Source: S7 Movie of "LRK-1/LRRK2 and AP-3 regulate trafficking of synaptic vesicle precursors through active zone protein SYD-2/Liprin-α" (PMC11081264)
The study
The authors film fluorescently tagged proteins in neurons of living C. elegans to ask how synaptic vesicle proteins and lysosomal proteins are sorted and transported out of the cell body, comparing wild type with mutants in candidate sorting and transport genes.

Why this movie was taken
It is the syd-2 mutant example, syd-2(ok217), a null allele lacking the active zone protein SYD-2/Liprin-α; other movies show wild type and other mutants. It shows one PLM touch receptor neuron: the cell body is on the right, and the proximal part of its process runs to the left, so leftward is away from the cell body (anterograde). Green is SNG-1::GFP, a synaptic vesicle protein; red is CTNS-1::mCherry, a lysosomal cysteine transporter; overlap looks yellow. L4 worms were anaesthetised with tetramisole. The two colours were taken one after the other, at 1.3 frames per second, for about 3 min (234 frames; playback 20 fps), so fast-moving spots may be slightly offset between colours. A scale bar is drawn but its length is not stated.

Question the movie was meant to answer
Without SYD-2, where is each marker found, how does it move along the process, and do the two travel together or separately?

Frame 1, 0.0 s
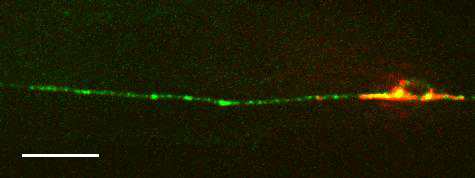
The PLM touch neuron makes synaptic vesicle proteins and lysosomal proteins in its cell body, where Golgi and endosomal membranes sort them into carriers. From other work, the kinesin-3 motor UNC-104/KIF1A pulls synaptic vesicle precursors outward along microtubules, dynein can bring cargo back, and the two protein classes can share a carrier on leaving the cell body. SYD-2/Liprin-α, best known for building active zones, also binds UNC-104 and promotes its transport. In this null mutant the question is whether SNG-1, a vesicle membrane protein, and CTNS-1, a lysosomal membrane transporter, still leave the cell body, and whether they do so together.

At the start, the neuron holds most of its CTNS-1 in and beside the cell body, overlapping strongly with SNG-1 in bright patches around a dim centre, probably the nucleus. Both markers also enter the first stretch of the process and the short extension on the opposite side. Beyond that, SNG-1 continues outward as a chain of puncta with one brighter accumulation, while CTNS-1 shows only one or two faint spots close to the cell body. So SNG-1 reaches the process without SYD-2, mostly without detectable CTNS-1. One frame cannot tell moving carriers from stalled ones, and overlap at this resolution does not prove a shared membrane.

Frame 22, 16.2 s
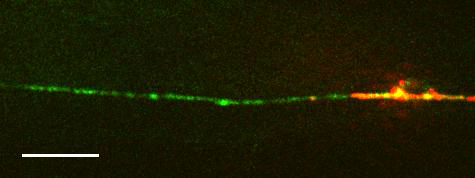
Without SYD-2, the neuron's membranes are still mobile, but the carriers with clear CTNS-1 signal go only a short way. The compartment holding both markers in the first stretch of the process creeps outward, with a small pullback before the last advance, ending about a tenth of the scale bar further out. Its leading end is now richer in CTNS-1 than SNG-1. This looks like a tubule or string of endolysosomal carriers being drawn along microtubules, probably by a kinesin with opposing dynein pull.

The separate CTNS-1 spot ahead of it, which overlaps SNG-1, contains at least two small carriers: one with both markers hops outward by about 0.15 scale bar at 3.9 s and has rejoined the other by 5.4 s. Together they drift outward by less than a tenth of the scale bar by 12 s and then stall. On the opposite side, a CTNS-1-rich structure enters view late and moves toward the cell body, so lysosomal membrane also occupies the posterior process.

Further out, the brightest SNG-1 accumulation stays put, while fainter SNG-1 puncta between the stationary ones rearrange, suggesting mobile vesicle carriers passing parked clusters. These carry no detectable CTNS-1.

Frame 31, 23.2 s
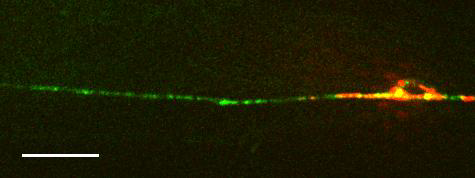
The lysosome-rich compartment in the proximal process now advances more steadily, so membrane carrying CTNS-1 and SNG-1 can still be pulled outward without SYD-2. Its leading end moves about a fifth of a scale bar in 7 s, with no clear pullback. As it lengthens it thins and becomes unevenly beaded, with SNG-1-rich and CTNS-1-rich stretches. A tubule stretched by motors, perhaps beginning to sort its contents, would look like this, but so would closely spaced carriers spreading apart; no piece clearly detaches.

The CTNS-1 spot ahead resolves into two by 18.5 s. The inner one holds its place, so the compartment is closing on it, while the outer one, which also overlaps SNG-1, moves about 0.13 scale bar outward by 22.4 s. Small carriers can therefore be pulled out one at a time.

In the cell body, a CTNS-1-rich finger extends around the dim centre from about 21 s, just as the CTNS-1-containing stretch behind the soma withdraws and leaves SNG-1 in its place. Lysosomal membrane may be passing from one arm to the other. The outer posterior structure continues slowly toward the soma.

Further out, one bright SNG-1 punctum weakens, though the whole distal process dims slightly at the end, so focus may contribute; the brightest accumulation holds its place. CTNS-1 remains undetectable there.

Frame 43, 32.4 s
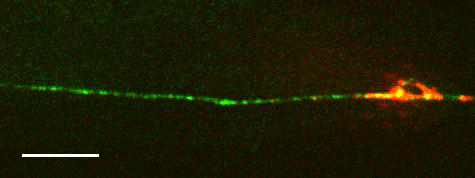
The neuron's CTNS-1-rich compartment reverses, so outward pulling without SYD-2 is not sustained. By 24.7 s its leading stretch is nearly pinched off from the part beside the soma, with only faint SNG-1 between them. It then barely moves for about 5 s before retreating toward the soma by some 0.4 scale bar in 3 s, rejoining the proximal part. A parked carrier or thin-necked tubule that lost its kinesin pull would do this; either dynein or elastic recoil could drive the return. SNG-1 puncta remain where the tip had been, and a small spot with both markers lags behind, suggesting some membrane was left behind, though the SNG-1 there may always have been separate.

Meanwhile, the small carrier that had separated from its partner keeps moving outward, about another 0.4 scale bar by 30.9 s, then pauses, while the partner stays put. It overlaps some SNG-1. Small lysosomal carriers can therefore travel independently of the compartment, and here in the opposite direction.

The somatic CTNS-1 finger shrinks while the stretch behind the soma refills with CTNS-1, then regrows from about 29 s as that stretch empties again. Their opposite changes suggest that the same membrane is drawn alternately into the soma and out along the posterior process. The brightest SNG-1 accumulation remains parked.

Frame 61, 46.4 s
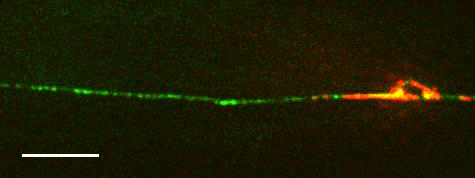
The neuron draws its CTNS-1-rich compartment out again, so the earlier retreat was one phase of back-and-forth motion rather than a lasting failure of outward pulling without SYD-2. The tip gains nearly 0.3 scale bar over 14 s, and the leading stretch becomes thin and CTNS-1-rich while SNG-1 stays concentrated nearer the soma. This repeats the earlier uneven distribution and fits a tubule drawn out by motors, though tightly packed carriers remain possible.

A small CTNS-1 spot just ahead becomes indistinguishable from the tip by about 37 s. A similar spot separates by 39.4 s, overlaps the stationary SNG-1 punctum at 44.8 s and has passed it by 46.4 s. Fusion and release, or simply close approach, would do this; the passing suggests that a lysosomal carrier can travel independently of SNG-1 clusters.

The carrier that had moved further out races back about half a scale bar in 5 s, more than twice as fast as it left, probably under dynein. It meets its stationary neighbour at 37.1 s and apparently passes it, since a faint spot with both markers stands on the soma side from 38.6 s.

The brightest SNG-1 accumulation stays parked. The posterior CTNS-1 structure moves little, but a small CTNS-1 spot leaves it and crosses to the soma between about 34 and 38 s, so small carriers move there too.

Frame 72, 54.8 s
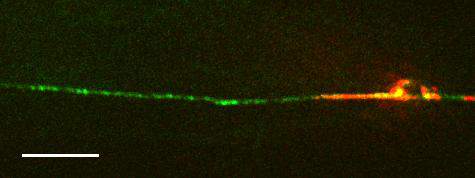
The neuron continues to pull its endolysosomal compartment outward without SYD-2. The tip gains about a quarter of a scale bar, mostly in the last 3 s, as a thin extension containing CTNS-1 and some SNG-1. It reaches past the nearby SNG-1 punctum and the nearer CTNS-1 spot, which are no longer separable from it; they may have fused with the tubule or may simply lie alongside it. Because that spot had been waiting just ahead, part of the sudden gain may be the tip joining it rather than fast travel. The other CTNS-1 spot drifts slightly toward the soma and is almost touching the tip.

In the soma, the CTNS-1-rich finger from the posterior side meets the axon-side membrane by 49.4 s, forming a continuous arch. By 51.0 s the arch has parted near its posterior base, and the remaining arm then shortens toward the axon side. Fusion followed by fission could transfer lysosomal membrane across the soma this way, though contact and sliding of separate tubules would look similar.

The posterior CTNS-1 structure, previously almost parked, moves toward the soma until 51.8 s, then reverses away, suggesting opposing motor pulls there too. The brightest distal SNG-1 accumulation stays parked, without detectable CTNS-1.

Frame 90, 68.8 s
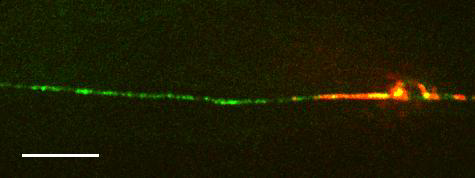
The neuron now sends a small carrier outward from the tip region of its endolysosomal compartment. A spot with both CTNS-1 and SNG-1 emerges from about 58.7 s and is clearly separate by 60.3 s. It moves about 0.3 scale bar from the tip by 67.2 s, fastest after 62.6 s, while the main tip stays roughly in place. The markers move together, so some synaptic vesicle protein apparently travels with lysosomal protein without SYD-2. The carrier starts where a parked CTNS-1 spot had just met the tip, so it may be that carrier setting off again; kinesin-driven fission of the thin extension is the alternative. A little CTNS-1 stays behind at the tip.

In the soma, the axon-side arm shortens further while the posterior finger regrows by 59.5 s, leaving only a faint bridge between them. The link along the soma's base also opens from about 55 s, leaving weak SNG-1 in the gap, so the axon-side and posterior CTNS-1 membranes are now largely apart. The posterior CTNS-1 structure turns back toward the soma, mostly before 66.4 s, then stalls, again consistent with changing motor balance. The brightest distal SNG-1 accumulation remains parked without detectable CTNS-1.

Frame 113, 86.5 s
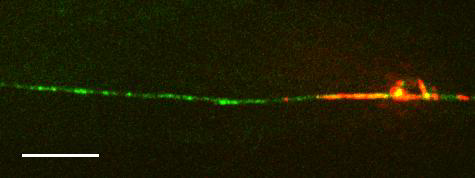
The neuron reconnects its somatic endolysosomal membrane while outward transport along the process stalls. A CTNS-1-rich extension grows from the axon-side membrane along the base of the soma by 83.4 s and meets the posterior membrane by 86.5 s, crossing a gap previously holding only weak SNG-1. This is a different route from the earlier arch, and could be a motor-drawn tubule fusing or merely touching. At the same time, a narrow gap appears between the soma and the compartment in the process, perhaps the start of fission or only thinning of a neck.

The small carrier, still carrying both markers, gains only about another tenth of a scale bar by 74.2 s and then stays nearly still. The compartment's tip slips back by a little under a tenth, leaving a second small spot with CTNS-1 and SNG-1 just ahead of it by 85.8 s. Separation from the compartment therefore did not lead to sustained transport here.

The posterior CTNS-1 structure moves away from the soma until about 74.9 s, pauses, and returns after 80.3 s, again consistent with opposing motors. The brightest distal SNG-1 accumulation remains parked, without detectable CTNS-1.

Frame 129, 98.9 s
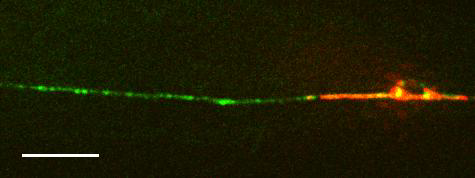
The neuron now pulls its small outlying carrier back while its endolysosomal membrane links up across the soma. The carrier with CTNS-1 and some SNG-1 makes one short step toward the soma by 88.1 s, holds until 92.7 s, then returns in further steps, about 0.3 scale bar in all. Probably dynein took over, so this carrier's outward trip without SYD-2 has largely been undone. Just ahead of the compartment's tip it meets the second small spot, which had itself moved slightly outward and also carries both markers; by 98.9 s the two cannot be separated, so they may be docked together, fused, or only side by side.

The gap between soma and compartment fills with CTNS-1 by 95.0 s, so it did not lead to lasting separation.

The link along the base of the soma persists, favouring a real connection over brief contact. The posterior finger shortens, regrows by 95.0 s, then collapses after 96.6 s, as CTNS-1 fills the SNG-1-containing gap to the posterior structure. Here too the finger and the posterior stretch change in opposite directions, as if membrane were redirected from one to the other, though fusion is unproven. The brightest distal SNG-1 accumulation remains parked, without detectable CTNS-1.

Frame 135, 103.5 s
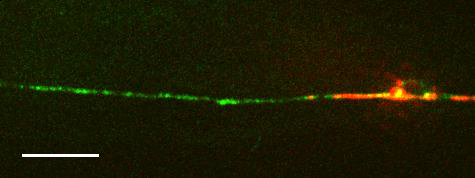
The neuron pulls lysosomal membrane out of its soma on the posterior side, undoing the link that had just formed there. The outer tip separates by 99.7 s and moves away from the soma. The remaining CTNS-1-rich stretch thins, and by 102.0 s it has parted from the posterior somatic patch and follows the tip outward, leaving SNG-1 with little CTNS-1 in the widening gap. Motor tension breaking a stretched tubule in two places would explain this, though carriers that had only been touching could also separate. Reported mixed microtubule polarity in PLM's posterior process means either kinesin or dynein could be pulling.

On the axon side, the compartment tip holds until 100.4 s, then retreats nearly 0.2 scale bar by 102.7 s and stops, while the small carrier with both markers stays put. Their separation therefore grows by retreat of the compartment, not renewed outward transport. The link along the base of the soma thins beside the posterior patch, while the brightest distal SNG-1 accumulation stays parked, without detectable CTNS-1.

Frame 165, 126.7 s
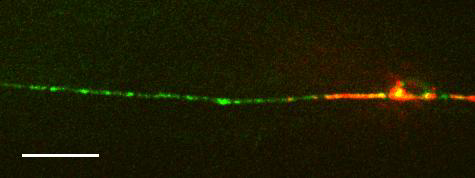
The neuron sends its small carrier outward again, showing that the earlier return was another phase of back-and-forth movement without SYD-2. The carrier first hops about a tenth of the scale bar away from its neighbouring spot at 106.6 s and comes back by 108.9 s. From about 111 s it leaves for longer, moving roughly 0.27 scale bar outward by 122.8 s before it stalls, while the neighbour stays parked just ahead of the compartment. CTNS-1 and SNG-1 move together throughout this run, which favours a shared carrier over chance overlap with a stationary SNG-1 punctum. The two spots had therefore not merged for good. The larger compartment wavers too, netting only about 0.1 scale bar outward, mostly after 119.0 s. As it advances, a gap in CTNS-1 reopens between it and the soma by 122.8 s and is still there at 126.7 s. Outward pull may be thinning or cutting the neck, but a similar gap earlier refilled.

On the posterior side, the CTNS-1 structure withdraws further until about 111.2 s. Small spots with both markers then appear in the gap, and by 126.7 s form a thin stretch toward the soma, either a regrowing tubule or aligned carriers. The link along the soma's base persists, and the brightest distal SNG-1 accumulation stays parked without detectable CTNS-1.

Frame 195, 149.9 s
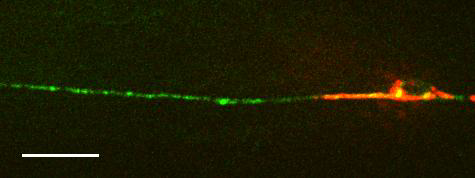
The neuron returns lysosomal membrane to its soma from the posterior process. The CTNS-1-rich stretch there, carrying some SNG-1, stays short of the soma until about 142.1 s, then moves in, reaching the posterior somatic patch by 146.0 s and joining or overlapping its short finger by 149.9 s. The outer posterior structure withdraws after 142.1 s, so opposing pulls probably divided this membrane, though two separate carriers could have parted.

The link along the soma's base breaks by about 129 s, stays open until about 138.3 s, then regrows and thickens by 149.9 s. The connection is therefore reversible, weaker support for stable fusion than its earlier persistence suggested.

On the axon side, the small carrier is pulled back about 0.3 scale bar in 5 s, reaching its parked neighbour by 132.1 s; by 134.4 s only the neighbour remains distinct, so the carrier has probably gone on to the compartment's tip. The return is more than twice as fast as the outward run, probably under dynein. The compartment makes no net advance, and its gap from the soma has closed again.

Further out, an SNG-1 patch without detectable CTNS-1 gathers around 135–142 s and disappears as the next punctum outward brightens by 145–148 s. Vesicle protein probably moved outward there on its own, while lysosomal membrane did not. The brightest SNG-1 accumulation stays parked.

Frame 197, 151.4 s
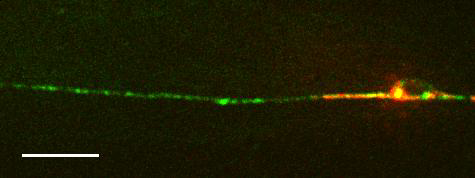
The neuron's major membranes mostly hold position over these 1.5 s, while its newly returned posterior lysosomal membrane may be thinning. CTNS-1 signal falls along the stretch just behind the soma, and its short finger at the posterior patch, still clear at 150.6 s, is almost gone by 151.4 s. SNG-1 puncta beneath it and in the posterior patch now stand out with less CTNS-1 over them. Lysosomal membrane sliding out of the stretch, or its tubule narrowing, would do this without SNG-1 having to move.

CTNS-1 also weakens in the link along the soma's base, the axonal compartment and the outer posterior structure, so a small focus or signal change probably accounts for part of the loss, and the richer SNG-1 overlap is not evidence of new sorting.

The base link remains continuous but faint near the posterior patch. The compartment's tip and the brightest distal SNG-1 accumulation stay parked, so this interval shows no outward lysosomal transport.

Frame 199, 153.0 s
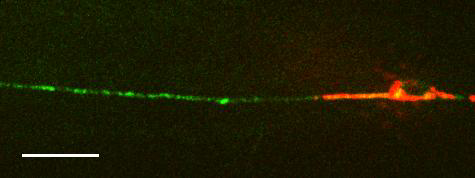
The neuron's lysosomal membranes keep essentially the same layout over these 1.5 s, so the thinning suggested in the last note was probably not real. CTNS-1 signal recovers together in the soma, the axonal compartment and the posterior process, and the short finger at the posterior patch is visible again by 152.2 s and clear by 153.0 s. Membrane would hardly refill all these places at once, so a brief focus or signal change explains the dip better.

SNG-1 weakens over the same period in the soma and in the puncta just proximal to the brightest accumulation, while more distal puncta stay bright. This is probably also focus, not vesicle protein leaving. The higher CTNS-1 to SNG-1 ratio is therefore not evidence of sorting.

The link along the soma's base looks interrupted beside the posterior patch at 152.2 s but is continuous by 153.0 s, too brief to call a break and rejoining. The compartment's tip, the faint spot just ahead of it and the brightest SNG-1 accumulation stay parked, so outward lysosomal transport remains stalled.

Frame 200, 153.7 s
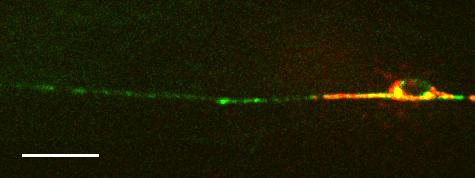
The neuron shows no clear membrane movement in this 0.7 s; the change is mostly in which part of it is in focus. SNG-1 brightens again in the soma, in the gap behind the posterior stretch and in the puncta just proximal to the brightest accumulation, while the more distal puncta fade together without shifting position. Vesicle carriers could hardly empty one long stretch of process and fill another in a single frame, so a slight tilt or focus change explains this better. The return of the proximal puncta in place supports the last note's view that their SNG-1 had never left.

CTNS-1 keeps its layout: the axonal compartment's tip, the faint spot just ahead of it and the link along the soma's base all stay put. The stronger overlap with SNG-1 in these membranes reflects recovered SNG-1 signal, not new mixing. The distal process still has no detectable CTNS-1, so outward lysosomal transport without SYD-2 remains stalled.

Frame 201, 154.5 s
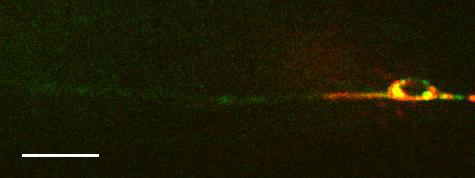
The neuron shows no clear membrane transport in this 0.8 s. Its soma and process have shifted relative to the focal plane, exposing a different level of the cell body. CTNS-1 and SNG-1 now form a nearly complete ring around the dim centre, with patches on its far side where only weak SNG-1 showed before. Endolysosomal and Golgi-derived membranes probably surround the nucleus at several depths, so this ring need not have just assembled. It also means that focus could have contributed to some of the earlier finger and arch changes in the soma, especially the brief ones.

Along the process, SNG-1 puncta dim together and the axonal compartment blurs in both markers, but its CTNS-1-rich tip and the brightest SNG-1 accumulation keep their places. The faint spot ahead of the tip is lost from view, which cannot be read as departure or fusion. The outer posterior structure also stays put, so there is still no sign of renewed outward lysosomal transport without SYD-2.

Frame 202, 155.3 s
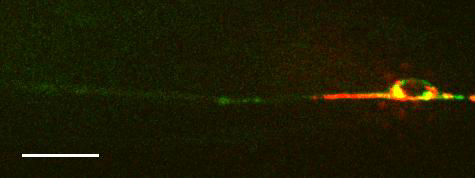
The neuron's axonal membranes come back into focus essentially where they were, so these 0.8 s show no clear transport. The endolysosomal compartment is again a thin, sharply bounded stretch joined to the soma, CTNS-1-rich toward its tip and with more SNG-1 near the soma. That gradient was hard to see in the blurred frame, and its return suggests a lasting difference in content along the membrane, whether it is one tubule or closely packed carriers.

The small CTNS-1 spot just ahead of the tip is visible again, still separated by a narrow gap, so it had neither fused nor left.

In the soma, CTNS-1 fades from the far side of the ring, leaving mainly SNG-1 there, while the base link persists. This quick reversal supports the focal-plane explanation over ring assembly and breakdown. The brightest distal SNG-1 accumulation and its neighbour stay parked without detectable CTNS-1, so outward lysosomal transport remains stalled without SYD-2.

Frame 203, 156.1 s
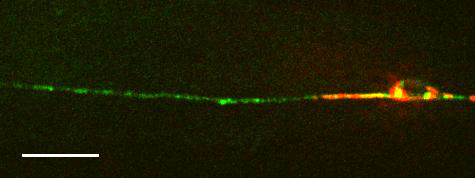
The neuron's distal SNG-1 puncta reappear all at once along the process, in 0.8 s, too quickly and over too long a stretch for vesicle carriers to have travelled there. The process has come back into focus, showing that SNG-1 stayed spread along it as closely spaced puncta joined by weaker signal. The brightest accumulation keeps its place and again shows the weaker extension on its soma side that it had before the blur. That side has been longer and brighter at some times and nearly absent at others while the main cluster stayed put, so the accumulation is probably several vesicle carriers, with some joining and leaving.

With SNG-1 sharp both near the soma and far out, CTNS-1 still ends near the endolysosomal compartment's tip. This supports a real difference in how far the two proteins extend without SYD-2, although CTNS-1 too faint to detect could be present.

The compartment shows more SNG-1 overlap, and the gap to the small CTNS-1 spot ahead is hard to see. In the soma, SNG-1 fades from the far side of the ring. Given the focus change, neither shows new mixing, fusion or transport.

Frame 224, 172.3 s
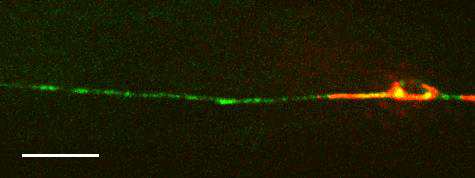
The neuron apparently passes a piece of lysosomal membrane across its soma, from the posterior side to the axon side. The CTNS-1-rich finger lengthens around the dim centre by 159.1 s. By 161.5 s a short rod lies beyond a gap from the remaining posterior arm, and by 163.8 s it meets the axon-side arm, which then shortens. This ordered movement supports the fission-and-transfer idea from the earlier arch, though fusion is unproven and focus may contribute. The base link opens near the axon side around 163.8 s and closes by 170.0 s.

Meanwhile, the CTNS-1-containing stretch behind the soma connects to the posterior patch by 163.8 s and is drawn in by 172.3 s, when a new finger appears, perhaps built from that membrane. SNG-1 puncta remain behind, so the two markers can separate. The outer posterior structure moves about 0.1 scale bar toward the soma after 166.9 s.

Along the axon, the compartment's tip slips back slightly, mostly after 166.9 s, and the brightest SNG-1 accumulation stays parked: lysosomal membrane is active in the soma but gains nothing outward.

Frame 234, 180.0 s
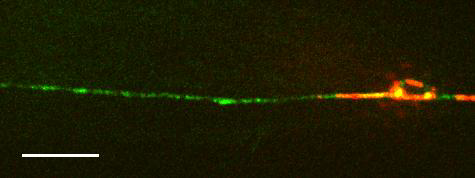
The neuron repeats its apparent transfer of lysosomal membrane across the soma, now with the separation easier to follow. The new CTNS-1-rich finger lengthens around the dim centre while still joined to the posterior patch at 176.1 s. By 177.7 s it has become a free rod, leaving a short stub behind, and it keeps moving toward the axon side. It has not reached the axon-side arm by 180.0 s. Motor pull followed by fission of a stretched tubule fits well: the rod keeps its form as it moves, which focus alone would hardly produce. It carries little SNG-1, whereas the patch it left is rich in both markers, so the proteins may segregate as the tubule forms.

The outer posterior structure moves about 0.1 scale bar toward the soma by 176.1 s, then stalls. In the axon, the compartment's bright tip slips back by a similar distance, leaving faint membrane ahead of it. The brightest distal SNG-1 accumulation stays parked without detectable CTNS-1. Without SYD-2, lysosomal membrane therefore remains mobile, but its outward trips in this neuron are short and mostly reversed.

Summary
PLM makes SNG-1 and CTNS-1 membranes in its soma, and motors, probably kinesin and dynein, distribute them along microtubules. Without SYD-2, SNG-1 occupied the visible axon throughout as puncta, with the brightest accumulation parked from 0.0 to 180.0 s. Most CTNS-1 stayed in the soma, the proximal axon and the posterior process. A compartment holding both markers, a tubule or closely packed carriers, extended until about 25 s, retreated by 32.4 s, and extended again to 54.8 s. It then wavered and slipped back, ending about 0.3 scale bar beyond its start, so its advances were only partly undone. Ahead of it, small carriers with both markers made repeated round trips: one left its partner at 18 s, went about half a scale bar out by 31 s and was back by 37.1 s; one was out by 60.3 s and back by 98.9 s; one left at 111 s and was back by 132.1 s. Posterior membrane also moved both ways, with some drawn into the soma by 172.3 s. Within the soma, CTNS-1-rich fingers grew and parted, the link along its base opened and closed, and a free rod was crossing by 180.0 s. Dimming and the ring around 151–156 s were mostly focus changes.

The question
The movie answers partly. Location is clear: SNG-1 extends far out, while detectable CTNS-1 stays within about 0.8 scale bar of the proximal compartment's tip, even at its furthest (31 s). CTNS-1 moves in short, mostly reversed trips; two fast returns (32–37, 127–132 s) took less than half the time of the outward runs. SNG-1 includes parked clusters, changing puncta and at least one probable outward shift without CTNS-1 (135–148 s), but dense signal limits tracking. The markers move together in the small carriers (58.7–74.2, 111–122.8 s), so some co-transport is well supported. Distal SNG-1 lacks detectable CTNS-1, and some CTNS-1 moves with little SNG-1 (177.7–180.0 s), so both modes occur. Sequential colours and resolution cannot prove a shared membrane. In a wild-type movie of the same study, CTNS-1 spots lie along the whole imaged stretch and travel more than a scale bar both ways, but its soma is not visible, so this single pair cannot show what SYD-2 changes.

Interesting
1. A CTNS-1-rich rod with little SNG-1 leaves the posterior somatic patch and crosses toward the axon side (about 159–164 s, again 176–180 s), much as an arm of the arch did at 51–55 s. Fingers grow as the posterior stretch empties and shrink as it refills (21–32, 96–99, 170–172 s), so posterior membrane may feed this transfer. I am fairly confident it moves, but less so about fission or fusion. Fast volume imaging and photoconverting the posterior stretch would test this, with wild type for comparison.

2. The axonal compartment repeatedly extends and retreats, with CTNS-1 richer toward its tip and SNG-1 nearer the soma. Opposing motors may stretch a tubule while its contents sort. The movement is clear; a continuous membrane is uncertain. In an unc-104 mutant movie of the same study, CTNS-1 carriers still move in both directions, so a motor other than UNC-104 may help. Photobleaching a segment would test continuity, and reducing dynein or other kinesins would test the motors.

3. The brightest SNG-1 accumulation holds its place while its soma-side part lengthens and brightens (about 37–93 s) and then nearly vanishes (136–148 s). It could be a capture site where vesicle carriers join and leave. Its persistence and changing shape are clear, its nature a guess. Bleaching it would test exchange; correlative electron microscopy would reveal its structure.

